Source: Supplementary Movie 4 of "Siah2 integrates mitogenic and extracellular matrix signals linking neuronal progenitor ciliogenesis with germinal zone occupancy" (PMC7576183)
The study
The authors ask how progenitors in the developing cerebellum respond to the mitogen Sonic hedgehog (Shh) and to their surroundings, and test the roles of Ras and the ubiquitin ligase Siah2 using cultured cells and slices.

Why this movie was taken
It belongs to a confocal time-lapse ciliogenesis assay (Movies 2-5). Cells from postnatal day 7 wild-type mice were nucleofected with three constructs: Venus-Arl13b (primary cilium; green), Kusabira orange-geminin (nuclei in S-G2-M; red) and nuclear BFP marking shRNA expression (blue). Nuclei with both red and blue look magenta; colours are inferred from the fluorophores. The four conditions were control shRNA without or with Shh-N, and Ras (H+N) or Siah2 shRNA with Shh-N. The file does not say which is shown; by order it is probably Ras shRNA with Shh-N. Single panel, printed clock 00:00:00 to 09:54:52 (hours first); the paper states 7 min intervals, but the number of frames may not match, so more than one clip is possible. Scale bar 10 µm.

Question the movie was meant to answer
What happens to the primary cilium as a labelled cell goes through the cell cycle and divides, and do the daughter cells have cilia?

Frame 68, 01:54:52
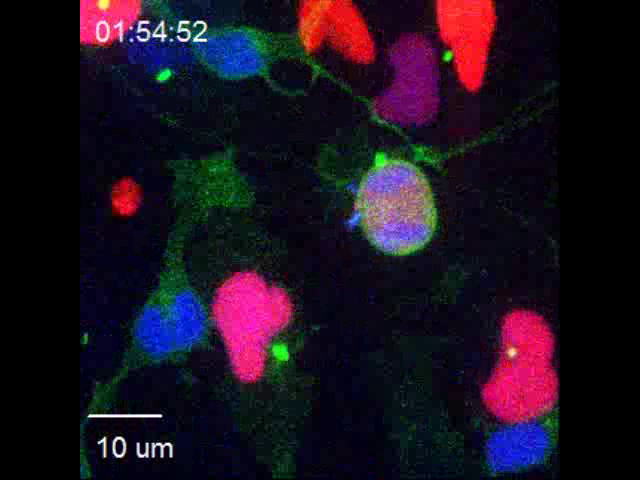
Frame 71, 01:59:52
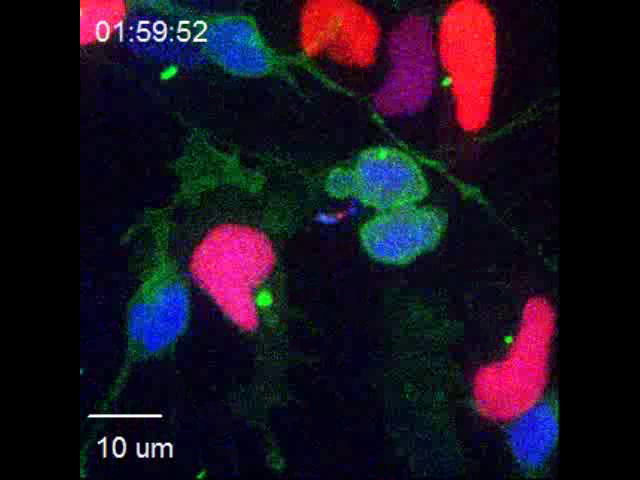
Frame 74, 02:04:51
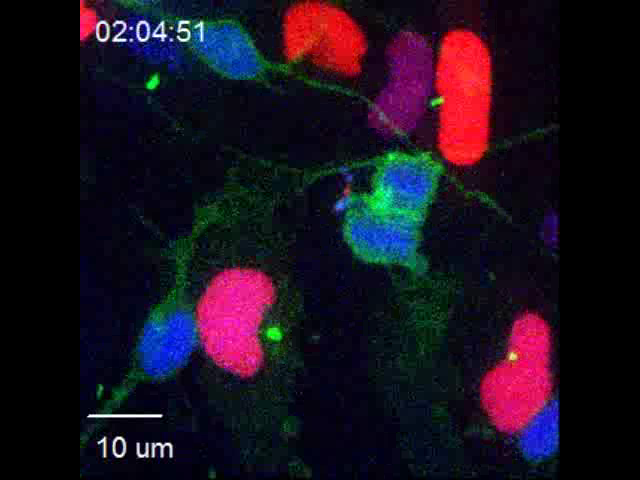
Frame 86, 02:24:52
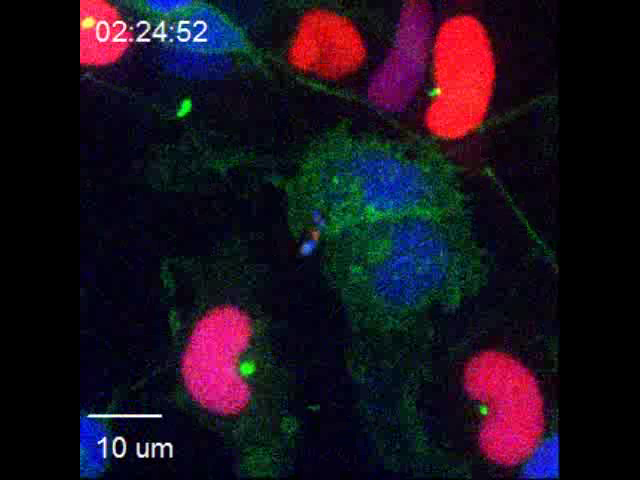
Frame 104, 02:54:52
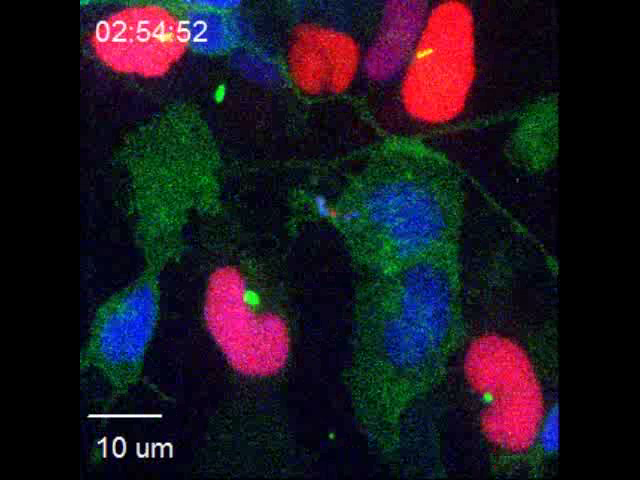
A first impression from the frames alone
The mitotic Arl13b spot lies at or beyond the cell outline, so it could still be a surface cilium. Seen: at 01:54:52 the spot protrudes past the rim at one pole of the first anaphase cell. In the third division it is on the outer margin at 05:39:52, just after envelope breakdown, and on the edge at one pole at 06:14:52. At other times (01:24-01:39, 06:09:52) it projects inside the outline, which a spot on the upper or lower surface would also do. Known: ciliary membrane is normally resorbed, shed or internalised with the mother centriole around mitosis. Inference: part of the cilium may stay exposed through anaphase, perhaps stabilised by excess Arl13b. The alternative is an internal remnant close beneath the cortex.

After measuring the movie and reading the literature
Cilium-marker spot touches dividing cell's outline twice
In dividing cerebellar progenitor cells a bright cilium-marker spot survives mitosis and lies on the cell's outline in only 2 of 14 measured images, being about 1-3 micrometres inside in the rest, so the movie cannot show whether it is a cilium on the surface or a remnant just under it.

The claim that the mitotic Arl13b spot may be a surface cilium needs a membrane-topology test, a centriole marker and z-stacks. None is in this file, so the claim stays untested.

The spot itself is real. In the first cell it persists from rounding to telophase. In the third it follows a rod-shaped interphase cilium and ends in one daughter. Distinct images are 5 min apart.

The centroid lies on the outline in 2 of 14 measured images: the first cell in anaphase (01:54:52, +0.11 um) and the third while still rounding (05:39:52, -0.02 um). Five minutes later the spots are 1.3 and 2.6 um inside. The third claimed edge position, 06:14:52, is 1.1 um inside. In anaphase or telophase the count is 1 of 5 images, and in Movies 2 and 5 it is 0 of 8. Movie 3 and the second cell were not measured; by eye the second cell's spot is near the rim. Older, poorer outlines gave different values for several frames, from -0.25 to +2.08 um, and were rejected because the plotted outlines were wrong; a mask measure put the peak inside in every frame.

Synthetic spots show that the method reads 0.1-0.2 um too far inward. The anaphase spot is thus about 0.3 um outside an assumed smooth outline. An exposed stub would do this; so would a remnant within a small bulge, though no bulge is resolved in that image. The third-cell spot vanishes and returns, so spot and outline may not share a depth. Equally, a spot seen inside could lie on the upper or lower surface.

Against a single pole-bound remnant, Movie 5's cell has two spots, one per daughter, and the third cell's spot does not approach the cortex in anaphase.

The source paper says cilia persist into early M and are briefly disassembled in late M. Fig. 5b shows this cell under Ras shRNA without the anaphase image. The nearest paper opened, on P7 cerebellum, found internalised cilia before mitosis and none on mitotic centrioles, and expressly disagrees with persistence in cultured cells. A review describes a membrane remnant at one spindle pole in neocortex. What remains new is only a live in-plane position.

Judgement: internal remnant near the cortex about 60%, depth or outline effect about 20%, surface cilium through anaphase about 12%, overexpression aggregate about 8%.

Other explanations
1. Surface-exposed cilium through anaphase (first reader). For: +0.11 um at 68 and -0.02 at 203; a spot on the upper or lower surface would also project inside, so the 12 inside images do not exclude it. Against: 1 of 5 anaphase/telophase images; 203 precedes full rounding and does not bear on anaphase; 0 of 8 images in Movies 2 and 5. About 12%.
2. Depth or outline effect: spot and outline at different depths, or local outline not smooth. For: spot vanishes and returns; Methods as read give no z-step or projection. Against: clipping enlarges the spot, but the injection test shows it does not push the centroid outward. About 20%.
3. Overexpressed Arl13b aggregate or vesicle, not ciliary. For: introduced Venus-Arl13b; tissue electron microscopy finds no mitotic cilia. Against: in the third cell it follows an elongated interphase cilium. About 8%.
4. Neurite bead mistaken for the spot: excluded at 68.

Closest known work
NEAREST, PMC11320830 (opened): electron microscopy of P7 cerebellum. Same cell type and question. It finds cilia internalised before mitosis, no axonemes or vesicles on mitotic centrioles, no surface cilia in S/G2 cells, and says this differs from the source paper's cultured cells. Differs: fixed tissue, no Arl13b overexpression, no live tracking. Left as new: only the in-plane position of the live Arl13b spot, on the outline in 2 of 14 images.
PMC8566538 (review, opened in passages): citing Paridaen 2013 (not opened), a ciliary membrane remnant at the older mother centriole's spindle pole in neocortical progenitors. Same: a spot at one pole; differs: cell type, and the remnant is internal.
PMC6699714 (opened in part): cilium loss mostly by shedding; cites mitotic resorption in PtK1 cells. PMC6219037 (opened in part): cilia typically absent in mitotic glioma cells. PMC3491994 (opened in part): daughters regrow cilia asynchronously.

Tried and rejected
Older outline fits were replaced by the summed-channel fit, checked by eye; a check's spot finder picked a wrong feature at frame 56 and weak features at 209-215. The 0.8 um overhang was rejected as a measure of protrusion because the spot is clipped and of similar radius. Neurite bead rejected by zoom. Not measured: the second cell, whose spot is near the left rim at 131-134 by eye, and Movie 3. A neurite crosses the spot in Movie 5 frame 38. The injection test used one cell and one image.

